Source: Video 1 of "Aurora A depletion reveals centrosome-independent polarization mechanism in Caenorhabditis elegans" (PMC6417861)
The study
The authors film one-cell C. elegans embryos to study how the anterior-posterior axis is set up, and test what the Aurora A kinase AIR-1 and the centrosomes do in it, using RNAi, mutants, laser ablation, shaped chambers and a physical model.

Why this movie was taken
It is the control for embryos depleted of AIR-1 by RNAi. Left: DIC. Right: merge of fluorescence. Red is RFP::NMY-2, non-muscle myosin, marking the cortical acto-myosin network; polar bodies also appear red. Green is both GFP::PAR-2, a polarity protein that can bind the plasma membrane, and GFP::SAS-7, which marks centrioles and is used to track centrosomes. The embryo was dissected from the mother and mounted on an agarose pad at room temperature. One frame every 10 s; the methods describe z-stacks covering 20 µm, shown as maximum projections. The clock is in min:s and runs from 00:00 to 10:00; what event sets zero is not stated. No scale bar in the movie; the paper takes a typical embryo as about 57 µm long.

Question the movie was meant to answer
In a control zygote, how do cortical myosin, PAR-2 and the centrosomes behave over time, and how do their positions relate to one another?

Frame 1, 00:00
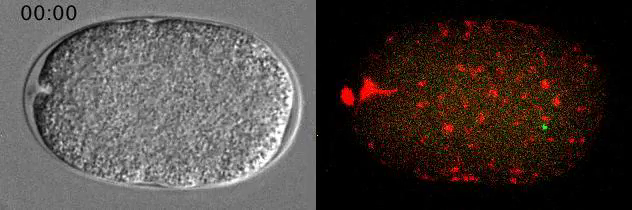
The one-cell *C. elegans* embryo is about to choose its anterior-posterior axis, and at this moment its cortex shows no clear polarity. Under the membrane lies a contractile acto-myosin network. From other work, the sperm-derived centrosomes, with AIR-1, locally quiet this network; cortical flow then runs away from that site, carrying anterior PAR proteins with it, while PAR-2 loads onto the membrane left behind. This control sets the normal timing and geometry against which AIR-1 depletion will be judged: does myosin clear, and PAR-2 load, next to the centrosomes?

Here NMY-2 forms scattered foci over most of the cortex, including toward the end opposite the polar bodies, so contractility has no obvious bias, although the foci there look somewhat weaker. The polar bodies, products of female meiosis, mark the probable future anterior. PAR-2 shows no membrane domain, only diffuse signal, which suggests it is still largely cytoplasmic. SAS-7 labels a single spot in the half away from the polar bodies, probably the sperm centriole pair not yet resolved into two. It seems to lie some way in from the end, but a maximum projection hides its depth, so its true distance from the nearest cortex is unknown. DIC shows no distinct pronuclei and only slight surface indentations.

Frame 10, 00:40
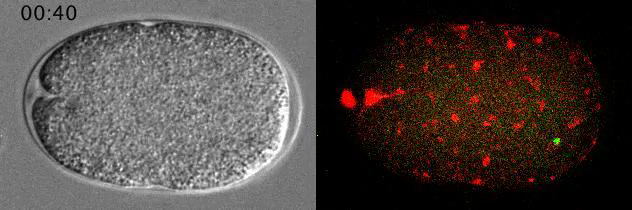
The zygote is starting to lose its symmetry: its centrosomes are on the move, and posterior cortex has begun to slide away from their side. Until about 00:20 the SAS-7 spot drifts under 2 µm in projection, mostly across the axis, and NMY-2 foci show little net movement. In other work, microtubule-dependent streaming carries the centrosomes across the axis before symmetry breaking (PMC7848089), so that may explain this part. After 00:20 the spot moves about 2 µm, mainly posteriorly, while foci in the posterior half move anteriorly at roughly 4-6 µm/min and toward the flank opposite the centrosomes; anterior foci barely move. Return flow in deep cytoplasm could link the two movements, but microtubule forces remain possible and depth is hidden.

Myosin has not cleared. NMY-2 brightens along the posterior edge around 00:20-00:30 as the surface there flattens, so contractility probably rises briefly. PAR-2 shows no membrane domain. Beside the polar bodies the indentation deepens and the attached NMY-2-rich strand reaches slightly farther inward, probably local contraction or a remnant of polar-body extrusion.

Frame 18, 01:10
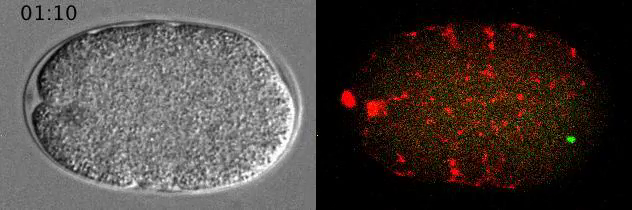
The zygote breaks symmetry visibly: cortical myosin is being lost around the posterior end, and flow away from it strengthens. NMY-2 falls close to background at the pole and on the centrosomes' side by about 01:00-01:10, whereas foci remain on the opposite posterior flank and persist at mid-embryo and toward the polar bodies. Two clusters on that opposite flank move anteriorly. The more posterior one covers roughly 4-5 µm in 30 s and the other about half that, so the cortex between them is probably compressing. Central foci in the posterior half also advance, by about 2-3 µm, and until about 01:00 slip toward that flank too. Foci on the centrosomes' flank move less, so the flow is not yet uniform.

SAS-7 advances another 3 µm or so toward the posterior, with a brief pause, ending about 7 µm from that edge in projection. This fits local inhibition of contractility by the centrosomes, although proximity alone does not prove it.

PAR-2 still forms no membrane domain, so myosin loss precedes visible PAR-2 loading here. The cleft beside the polar bodies has partly relaxed, and a smooth patch next to it, probably the female pronucleus, is becoming visible.

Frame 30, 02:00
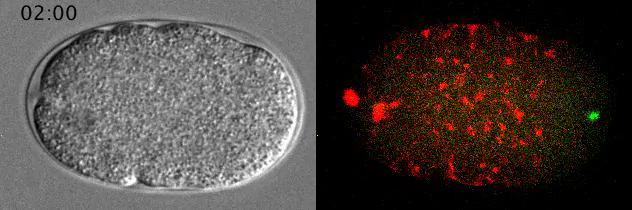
The zygote's actomyosin cortex is now pulling away from the posterior pole, so the asymmetry has become sustained. The most posterior clear NMY-2 foci lie about 5-7 µm farther anterior after 50 s, leaving a wider myosin-poor cap. On one flank, a transverse streak advances about 3-4 µm anteriorly, fastest before 01:30. Central foci advance about 2-3 µm, a streak on the opposite flank only about 1 µm, and foci nearer the polar bodies hardly at all, so posterior cortex is probably compressing against a slower, still contractile anterior. DIC fits this: furrows deepen on both flanks of the anterior half, while the pole stays smooth.

SAS-7 travels steadily, about 7 µm posteriorly and toward the long axis, ending about 3-4 µm from the pole in projection. Its path opposes the cortical flow, as deep cytoplasm returning posteriorly would, though microtubule forces remain possible. From about 01:40 the spot is elongated, with a hint of two lobes, so the two centrioles may already be parting. Because clearing started before this close approach, tight contact was probably not required, although depth is hidden.

PAR-2 still shows no membrane domain.

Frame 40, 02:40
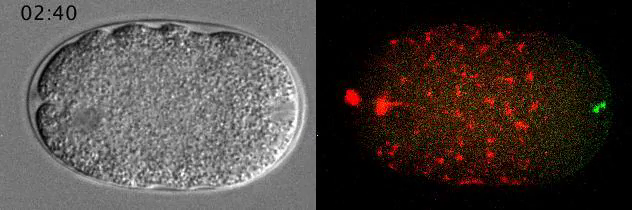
The zygote's centrosomes have reached the posterior pole and are separating, while actomyosin continues to withdraw from it. SAS-7 advances only about 2 µm, nearly all before 02:20, then stops about 2-3 µm from the pole in projection. The already elongated spot stretches further from 02:30, and by 02:40 it shows two adjoining spots about 1.5 µm apart, probably the two sperm-derived centrioles. In DIC, a granule-poor patch beside them probably marks the male pronucleus or pericentrosomal cytoplasm. The probable female pronucleus near the polar bodies is now a clearer smooth disc.

The posterior limit of NMY-2 retreats roughly 5-6 µm on one flank, fastest in the first 10 s, but little on the other, so clearing remains uneven. Central foci advance about 1-2 µm and slip about 2 µm toward the flank where the centrosomes began. The deep furrow on that flank relaxes, whereas ruffles persist in the anterior half and the cleft by the polar bodies deepens.

A very faint PAR-2 rim may be appearing across the posterior cap from about 02:30, still close to noise. If real, PAR-2 loading follows myosin clearance by over a minute.

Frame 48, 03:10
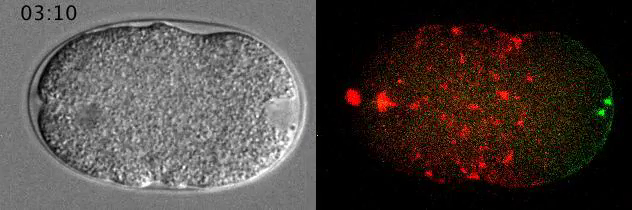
The zygote is now building its posterior domain: PAR-2 is loading onto the membrane around the centrosomes while actomyosin gathers at mid-embryo. The rim suspected at 02:30-02:40 strengthens by 03:00 and by 03:10 lines the posterior cap, so loading was probably real and does follow myosin loss. PAR-2 remains well behind the most posterior NMY-2 foci, about 18 µm from the pole, so clearing still leads loading.

The myosin limit barely moves now, but central cortex just anterior to it keeps flowing: foci there advance about 2 µm, against about 0.5 µm at mid-length, implying continued local compression. The same foci slip about 2 µm toward one flank, as in the previous interval, with less sideways motion after 03:00. Anterior ruffles on one flank give way to a broad indentation just posterior of mid-length, with NMY-2 nearby, probably an early pseudocleavage furrow.

The SAS-7 spots advance about 1 µm before 02:50, then stay against the pole, one nearly at the cortex, while separating from roughly 1.5 to 2.5 µm. They overlie an enlarging clear zone, probably the male pronucleus.

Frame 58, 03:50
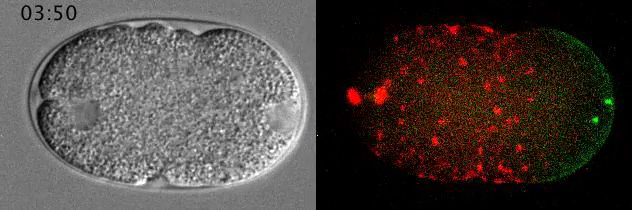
The zygote is strengthening and widening its posterior domain while the actomyosin network keeps compressing toward mid-embryo. PAR-2 on the membrane brightens and spreads along both flanks to roughly 12-15 µm from the pole. The last clear NMY-2 foci still lie about 18 µm away, so loading is catching up with a nearly stationary myosin border.

Tracked central clusters move only about 1-2 µm anteriorly but 1-3 µm transversely, resuming the earlier slip toward the same flank, mostly after 03:20. This could be chiral cortical flow, in which the two halves of this cortex counter-rotate in other work (PMC4269833), or rolling about the long axis; one imaged side cannot separate them. DIC shows the flank indentation sharpening and shifting about 2 µm anteriorly, with a notch on the opposite flank lying farther anterior, so any pseudocleavage furrow is not yet a complete ring.

The centrosomes stay about 3 µm apart until 03:30, then separate to nearly 5 µm. One remains at the pole while the other moves inward and sideways, probably around the male pronucleus. PAR-2 keeps spreading on both flanks meanwhile. The female pronucleus becomes clearer but has not migrated.

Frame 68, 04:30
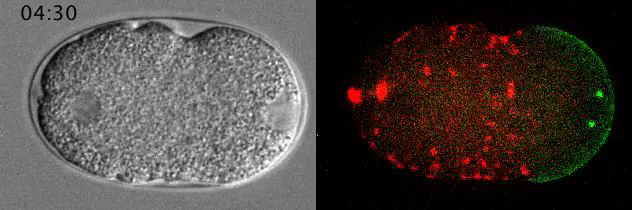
The zygote's two cortical domains now meet at a sharper boundary, and the actomyosin near it is folding the surface. PAR-2 brightens and reaches roughly 17 µm from the pole on both flanks, nearly touching the last NMY-2 foci. Loading has thus caught up with clearing, probably limited by the anterior PAR proteins, which are not labelled here.

Clusters at mid-embryo move about 1.5-2 µm anteriorly, and a more anterior one hardly advances, so compression continues. All shift toward the same flank, by less than 1 to over 3 µm. This unevenness favours rotational cortical shear, although rolling is still possible. One posterior cluster stretches into a transverse streak. The furrow deepens and moves another 2 µm anteriorly, with NMY-2 at its base, while the opposite notch relaxes: pseudocleavage remains one-sided.

The centrosomes separate from nearly 5 to about 7 µm, mostly after 04:10, aligning across the axis and moving 1-2 µm inward from the pole. PAR-2 strengthens meanwhile, so the domain does not need the closest centrosome contact to persist.

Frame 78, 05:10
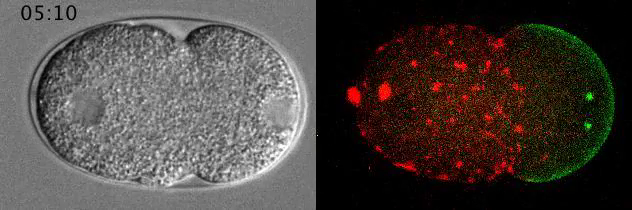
The zygote's pseudocleavage furrow is now two-sided, and it forms where the contractile anterior cortex meets the PAR-2 domain. The first furrow deepens and moves about 1 µm anteriorly, while from about 04:50 a new indentation forms nearly opposite it. NMY-2 foci link the two, as expected if local contractility is constricting the surface.

Posterior cortex still flows anteriorly: a cluster near the new indentation advances almost 3 µm at a steady pace. A mid-embryo streak advances about 2 µm but shifts over 3 µm toward that flank, mostly before 04:50, then fades. Near the first furrow, another streak also moves about 3 µm that way. New foci dot the anterior cortex by 05:00, so NMY-2 is turning over as well as flowing.

PAR-2 spreads to about 20 µm from the pole and abuts the myosin border.

Centrosome separation peaks near 7 µm at 04:40 and eases to about 6 µm. The pair lines up across the axis, flanking the better-defined male pronucleus, and lies over 5 µm from the pole, while PAR-2 persists there. The female pronucleus has hardly moved.

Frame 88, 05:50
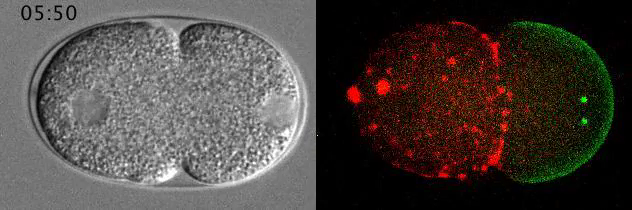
The zygote is concentrating myosin into its pseudocleavage furrow, which now constricts from both flanks at the border of the two cortical domains. NMY-2 gathers into bands at both furrow bases from about 05:30. By 05:50 a nearly continuous row of foci links them, probably an arc of a contractile ring; both indentations are 2-3 µm deeper. Compressed cortical flow probably feeds and aligns this network. An anterior cluster still advances about 2 µm, mostly before 05:40, with under 1 µm of transverse shift, so rotational shear looks weaker here. Anterior foci thin out mainly in the last 10 s, which could be pulsatile turnover or the start of network remodelling.

PAR-2 moves with the border, reaching about 22-23 µm from the pole without visibly entering the myosin-rich side.

The centrosomes stay about 6.5 µm apart until 05:30, then appear about 4-4.5 µm apart. The pair has probably tilted in depth, since projection hides that axis. It also moves about 1 µm farther inward. Neither pronucleus has clearly migrated.

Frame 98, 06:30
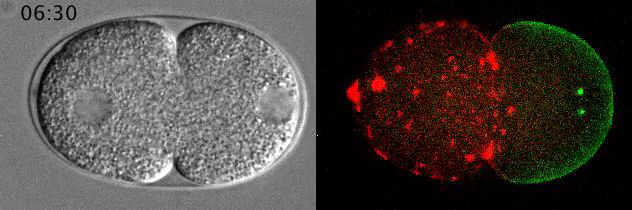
The zygote is deepening its pseudocleavage furrow, and myosin is consolidating at the two furrow bases instead of staying an even ring. The NMY-2 bands there compact into dense clusters and draw about 2-3 µm closer together. On the second-formed furrow's flank, the cluster also moves nearly 2 µm anteriorly, so compressive flow probably still feeds it. The arc linking the bases breaks into sparse foci: one advances about 2 µm before fading, so the row was probably transient. DIC shows an oblique crease running inward from the first furrow. NMY-2 foci persist across the anterior cortex and line its flanks by 06:30, which makes the thinning at 05:50 look like pulsatile turnover.

PAR-2 follows the furrow to about 24-25 µm from the pole.

The centrosomes stay roughly 4-5 µm apart with fluctuations, and drift about 2 µm toward the first furrow's flank and under 1 µm inward. The male pronucleus shifts similarly, so they probably move as one unit, by microtubule forces or cytoplasmic flow. The female pronucleus barely moves.

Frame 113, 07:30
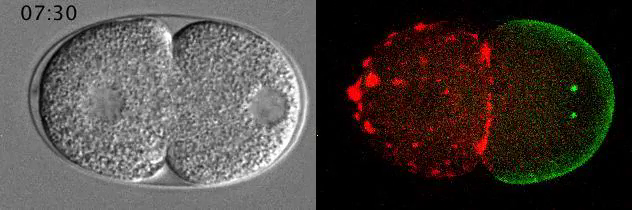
The zygote is aligning myosin along the pseudocleavage furrow while its pronuclei begin to migrate. From about 07:00, NMY-2 foci across the central anterior cortex thin out. By 07:20 a narrow line of NMY-2 nearly joins the two stretched-out basal clusters, probably the near-side arc of a ring. The arc that broke up by 06:30 was therefore being remodelled, not finally lost. The bases come no closer together, so the furrow is barely deepening, but it moves about 1-1.5 µm anteriorly. PAR-2 keeps pace and stays on its posterior side. NMY-2 foci remain along the anterior flanks and brighten around the anterior pole by 07:30.

The female pronucleus moves almost 3 µm posteriorly, mostly after 06:50. In other work, dynein pulls it along centrosomal microtubules, which are not labelled here. The male pronucleus and centrosomes move about 1.5 µm inward together, leaving the centrosomes 8-9 µm from the pole. Their separation fluctuates between 3.5 and 6 µm. PAR-2 remains on the membrane despite this retreat.

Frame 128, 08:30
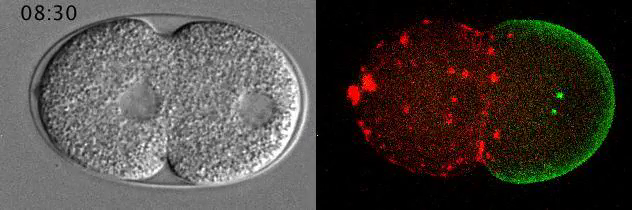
The zygote is relaxing its pseudocleavage furrow but keeping its polarity, while its pronuclei draw together. The NMY-2 line is most continuous at 07:40, then fragments from about 08:00 and is nearly gone by 08:30. One basal cluster disperses as its furrow opens into a shallow notch; the other persists longer, and so does its furrow, as expected if local myosin maintains constriction. Foci along the anterior flanks also fade. A central focus still moves 1-2 µm anteriorly, with little transverse shift, so flow is slow but not over. From about 08:00 a few foci appear just posterior to the furrow, so PAR-2's margin does not strictly exclude myosin.

PAR-2 holds its extent, so by now the domain probably needs little furrow contractility or close centrosome contact.

The female pronucleus travels about 7 µm posteriorly, faster than before; the male moves about 2.5 µm anteriorly. The centrosomes, on the male's anterior side, retreat to nearly 13 µm from the pole. Their separation fluctuates between 3 and 6.5 µm, probably from rocking in depth.

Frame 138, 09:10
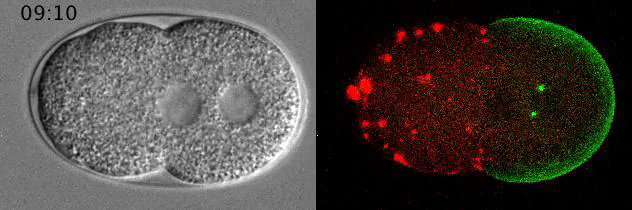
The zygote is bringing its pronuclei together while its contractile phase winds down. The female pronucleus travels about 8 µm posteriorly, nearly all after 08:40, with the fast approach expected when dynein pulls it along centrosomal microtubules. The male advances about 4 µm more steadily, narrowing the gap to about 4 µm, but they have not met. The centrosomes travel on the male's anterior side, reaching about 17 µm from the pole; their separation fluctuates between 4 and 6 µm.

The persistent furrow also opens to a shallow notch. Its NMY-2 cluster thins to a narrow line by 08:40, with roughly half its earlier bright signal gone, before the furrow visibly opens at 08:50; the remnant breaks up after 09:00. This order fits loss of myosin releasing the constriction, though it does not prove it. The foci just posterior to the furrow drift 1-2 µm anteriorly while fading, so their overlap with PAR-2's margin was transient and weak flow continues. Larger foci build along the anterior flanks, so the fading at 08:30 was probably turnover.

PAR-2 keeps its extent throughout, further supporting self-sustained polarity.

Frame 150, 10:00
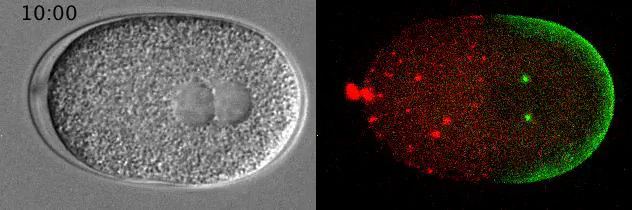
The zygote's pronuclei have met, and its polarising phase gives way to maintenance. The female pronucleus moves about 2.5-3 µm posteriorly and the male about 1 µm anteriorly. Their gap closes by about 09:40, in the posterior half, and they then press together along a flattened face. The centrosomes, about 4 µm apart at 09:20, separate steadily to about 8 µm by 09:50 and now flank the pronuclear junction, about 19 µm from the posterior pole. In other work, dynein and microtubules hold this complex together and then centre and rotate it; neither movement is clear yet.

The pseudocleavage furrow regresses completely, first on one flank and then the other, as its NMY-2 clusters fade. The anterior surface withdraws about 2 µm from the eggshell, probably as the cell rounds up. NMY-2 foci leave the anterior flanks and a few appear centrally, so the cortex is still turning over without sustained anterior flow.

PAR-2 dims near its margin but keeps roughly its extent without the furrow or nearby centrosomes, as expected if PAR antagonism maintains it.

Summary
The zygote turns a contractile cortex without clear polarity into two domains. At 00:00 NMY-2 foci are scattered, PAR-2 has no membrane domain, and SAS-7 lies roughly 13-14 µm from the future posterior pole. From about 00:20-00:30 posterior NMY-2 foci flow anteriorly while the centrosomes move toward the pole, and by 01:00-01:10 myosin is nearly gone from the pole and the centrosomes' side, probably because contractility falls locally. The centrosomes arrive and show as two spots by 02:40. A faint PAR-2 rim at about 02:30 becomes clear by 03:10, then spreads until it meets the myosin border around 04:30-05:10. Compressed anterior cortex gathers NMY-2 into a pseudocleavage furrow, one-sided at 04:30, two-sided by 05:10 and lined by myosin around 07:20-07:40. The furrow then relaxes and is gone by 10:00. The female pronucleus migrates mainly from about 06:50 and meets the male near 09:40, probably pulled by dynein along microtubules. PAR-2 keeps roughly its extent as centrosomes leave the pole, so polarity is by then maintained without them nearby, in other work by mutual PAR antagonism.

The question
The movie answers the descriptive question clearly and the causal one only partly. Myosin clears first at the pole and on the side where the centrosomes lie (by 01:00-01:10), while they are still about 7-8 µm from the edge in projection; the opposite posterior flank clears some 40 s later. PAR-2 then loads around them (02:30-03:10), more than a minute after clearing. Its margin meets the myosin border by 04:30 and follows it to the furrow (07:30). Centrosomes move about 19 µm from the pole by 10:00 while PAR-2 stays, so position matches onset, not upkeep. Maximum projection hides centrosome-cortex distance. One unperturbed embryo cannot show that centrosomes or AIR-1 cause clearing. The companion AIR-1-depleted embryo, where PAR-2 forms caps at both poles, is the comparison that bears on AIR-1; ablation is needed for the centrosomes.

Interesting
First, the centrosomes drift mostly across the axis until about 00:20, with little cortical flow, then move posteriorly as posterior foci start flowing anteriorly, within 10-20 s of each other. Meiotic-type streaming may explain the first part, and return flow of deep cytoplasm the second, although microtubules could contribute. I am moderately sure of the timing, less of the cause, since depth is hidden. Tracking yolk granules and centrosomes in 3D, with and without nocodazole, would help.

Second, central NMY-2 foci slip toward one flank from about 01:30 to 05:10, fastest near the posterior border (about 4 µm/min), slower at mid-length and slowest anteriorly. This could be chiral cortical flow from actomyosin torque, but in other work the two halves counter-rotate (PMC4269833), whereas here both drift the same way, so rolling may add to it. I am only moderately sure. Imaging both cortical faces, then altering RhoA activity, would test it.

Third, on both flanks NMY-2 at the furrow base drops by about half 10-20 s before the furrow visibly opens (08:00-08:30 on one, 08:30-08:50 on the other). Myosin loss may therefore release the constriction. I have limited confidence, given one embryo and 10 s sampling. Laser cuts across the furrow, with RhoA and F-actin reporters, could test it.

